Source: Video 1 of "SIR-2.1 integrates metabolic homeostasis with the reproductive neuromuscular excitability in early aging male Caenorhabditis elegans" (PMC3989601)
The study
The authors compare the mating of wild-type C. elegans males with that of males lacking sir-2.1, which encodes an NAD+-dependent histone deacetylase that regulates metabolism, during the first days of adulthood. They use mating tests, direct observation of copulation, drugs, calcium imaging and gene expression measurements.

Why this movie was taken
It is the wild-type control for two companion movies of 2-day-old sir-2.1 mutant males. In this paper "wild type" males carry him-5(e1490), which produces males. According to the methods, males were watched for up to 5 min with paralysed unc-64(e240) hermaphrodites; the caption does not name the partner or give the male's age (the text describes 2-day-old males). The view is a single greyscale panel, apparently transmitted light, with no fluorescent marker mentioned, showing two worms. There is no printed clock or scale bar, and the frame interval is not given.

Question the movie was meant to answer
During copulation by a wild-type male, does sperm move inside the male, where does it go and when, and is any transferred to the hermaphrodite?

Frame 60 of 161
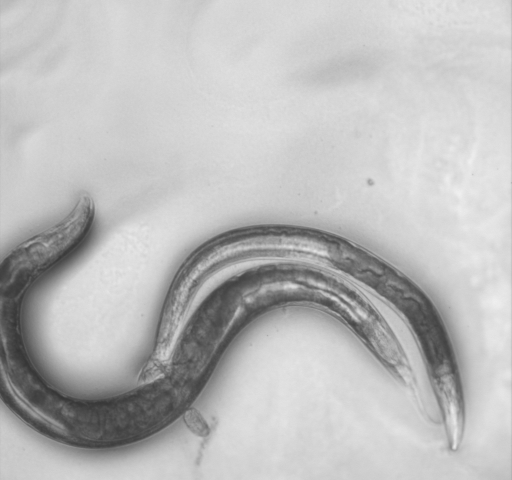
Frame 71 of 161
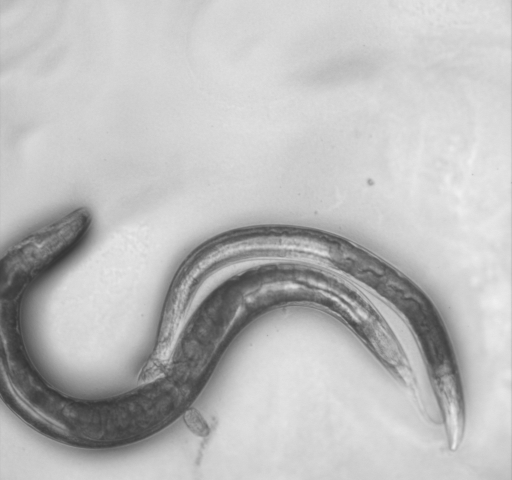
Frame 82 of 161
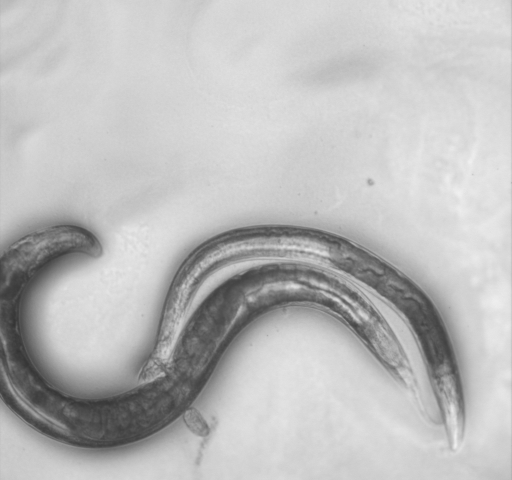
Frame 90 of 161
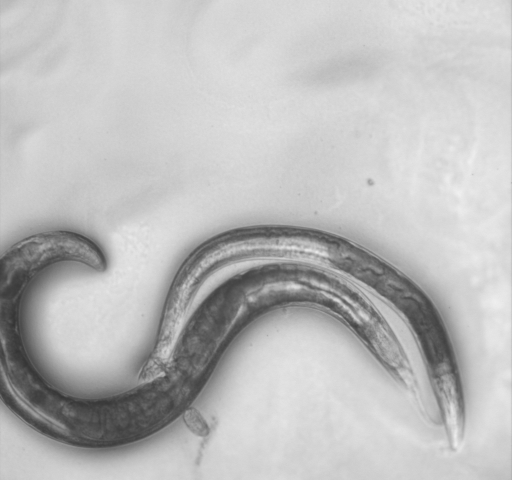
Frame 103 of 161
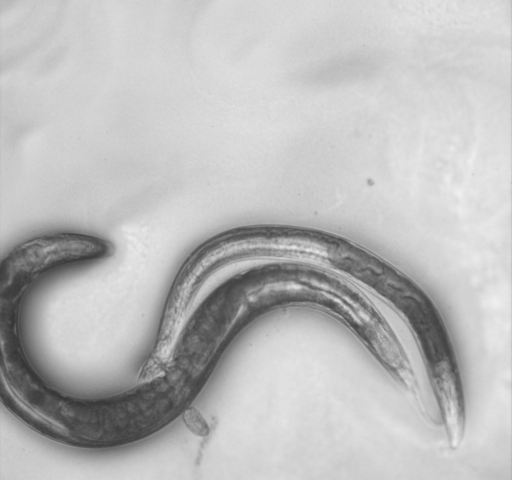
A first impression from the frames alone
Sperm flow accelerates about fivefold only after the column reaches the cloaca, as a two-stage release. Seen: the first granular column creeps as a packed mass from about frame 10 to 60. Grains then run at roughly twice (71) to five times (82-90) that speed without piling up at the tail. Known: valve exit and release through the cloaca are separable steps of transfer. Inference: the outlet may set the flow rate, so that its opening lets a pre-pressurised duct discharge. Stronger gonad contraction could also be triggered at arrival. The background does not predict a speed change, and it gives a quantitative feature to compare with sir-2.1 males.

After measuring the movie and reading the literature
Sperm speeds up fivefold near the exit
In one filmed mating of one wild-type worm, grains in the male's sperm duct creep at first, begin to speed up at about the time the front nears the exit, run about five times faster some 25 frames later and then slow again; the cause was not tested.

First, the limits: this is one mating of one wild-type male (1 of 1). No second wild-type ejaculation film and no frame interval exist, and neither pressure nor the outlet was measured, so the cause is untested.

During mating, a C. elegans male moves sperm from the seminal vesicle through the vas deferens and cloaca into the partner. The first reader saw the stream speed up about fivefold only after reaching the cloaca. I straightened the duct and measured grain speed at fixed positions.

The speed-up is real in this film. At s 188-208, grains move 0.9 px/frame in frames 29-50, 3.1 in 67-74 and 5.35 in 80-91, then slow to 3.9 and 1.9. Fixed positions exclude duct narrowing, and single kymograph streaks bend, so the same grains accelerate. There are no splices, repeats, drift or focus change. The method check used clean synthetic textures only.

The timing needs softening. Onset is about frames 55-58, while the front reaches s 240 at about 58 and s 250 at about 62. Speed is already 1.6-2 times its frame-37 level at 61; most of the gain comes later. It is a ramp, not a switch, and 'only after' is not supported strictly. The fastest stream is sparse, so speed is not sperm flux.

A fall in outlet resistance, helped by loss of the dense column, is my best guess (about 45%). Material brightens inside the hermaphrodite from about frame 81, some 20 frames after arrival. Of two sir-2.1 movies, where the paper says sperm is stuck, 0 of 2 show a fast phase, but noise, scale and unknown time bases make this weak. Against my reading, tissue beside the duct shifts 2 px in frames 63-71, which a stronger push would explain, and hermaphrodite head motion peaks near the speed peak, so an uneven frame interval is not fully excluded.

The source paper describes sperm draining or sticking and proposes that muscles open or pinch the duct. Figures 2, 3 and 3-S1 show success, progeny, muscle calcium and a cartoon, not speed. The nearest paper, PMC1564418, defined the stages in 2006; PMC3219595 saw seminal-fluid TRY-5 leave in stages. What is left as new is a speed profile from one animal. Aligned kymographs from several wild-type and mutant males with known frame times would decide whether it is regular.

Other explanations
(1) Stronger drive from a posterior body, gonad or intestinal contraction (about 25%). For: a wall landmark, slow from frame 41 to 63 (105.65 to 104.8), moves 2 px anteriorly in about frames 63-71; an earlier shift in frames 1-13 accompanies the first column movement; intestinal calcium rises as sperm moves through the duct (PMC5295609). Against: speed had already reached 1.8 px/frame by 61, before that step, and the landmark moves slowly during peak flow. It could also be a result of emptying. (2) Plug exit alone, with constant drive and outlet (about 15%). For: speed peaks when grains are sparse. Against: onset at or before visible exit, though clear fluid ahead may already be leaving. (3) Two materials, secretory granules then sperm; TRY-5 pools leave before sperm (about 7% as main cause). For: later grains are sparser. Against: single streaks accelerate. (4) Uneven frame interval (about 8%). For: hermaphrodite head motion also peaks near the speed peak (2.32 and 2.16 at frames 81 and 85 against 0.5-1.3 at most earlier frames). Against: the head is slow at 89 (0.73) while grains are still fast, and wall motion does not scale with grain speed. Not excluded. (5) Narrowing of the duct: rejected, because speeds change at fixed positions.

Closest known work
Nearest: PMC1564418 (opened, passages) defines initiation, release, continued transfer and cessation; initiation 14.4 s and release 17.2 s after insertion, whole process 90.2 s; failed release makes sperm collect in the duct; sphincter presumed to open the cloaca. Same stages; no within-duct speed found. Left as new: only a fixed-position speed profile from one male. PMC3219595 (opened, passages): TRY-5::GFP leaves the vas deferens, a brief pause follows, then the valve pool 'travelled rapidly' and sperm follow; staged release of seminal fluid, n = 5, no speed in the passages read. PMC4103683 (opened, passages): cutting spicule tips allows valve opening without release; linker-cell ablation traps sperm. PMC5295609 (opened, passages): intestinal and anal depressor calcium during transfer. PMC13578819 (abstract opening only): mouse vas deferens, redistribution then ballistic flow opening a distal segment.

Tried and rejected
Fifteen-frame median subtraction left broad brightness flashes, removed by a spatial high-pass. Some windows at s 150-190 lock onto near-static texture (frames 67, 76, 107, 112) and were ignored. My first timing, onset 8-12 frames before arrival, was withdrawn: at s 205-228 it partly reflected recovery from a dip at frame 46. Noise and duplicates limit v002; weak correlations and a 9-frame median limit v003, so slow net advance there is not excluded. Narrowing, splicing, drift and focus were rejected as causes. The valve position could not be fixed: first moving grains start near s 150-175, not at the sharp boundary at s 20.

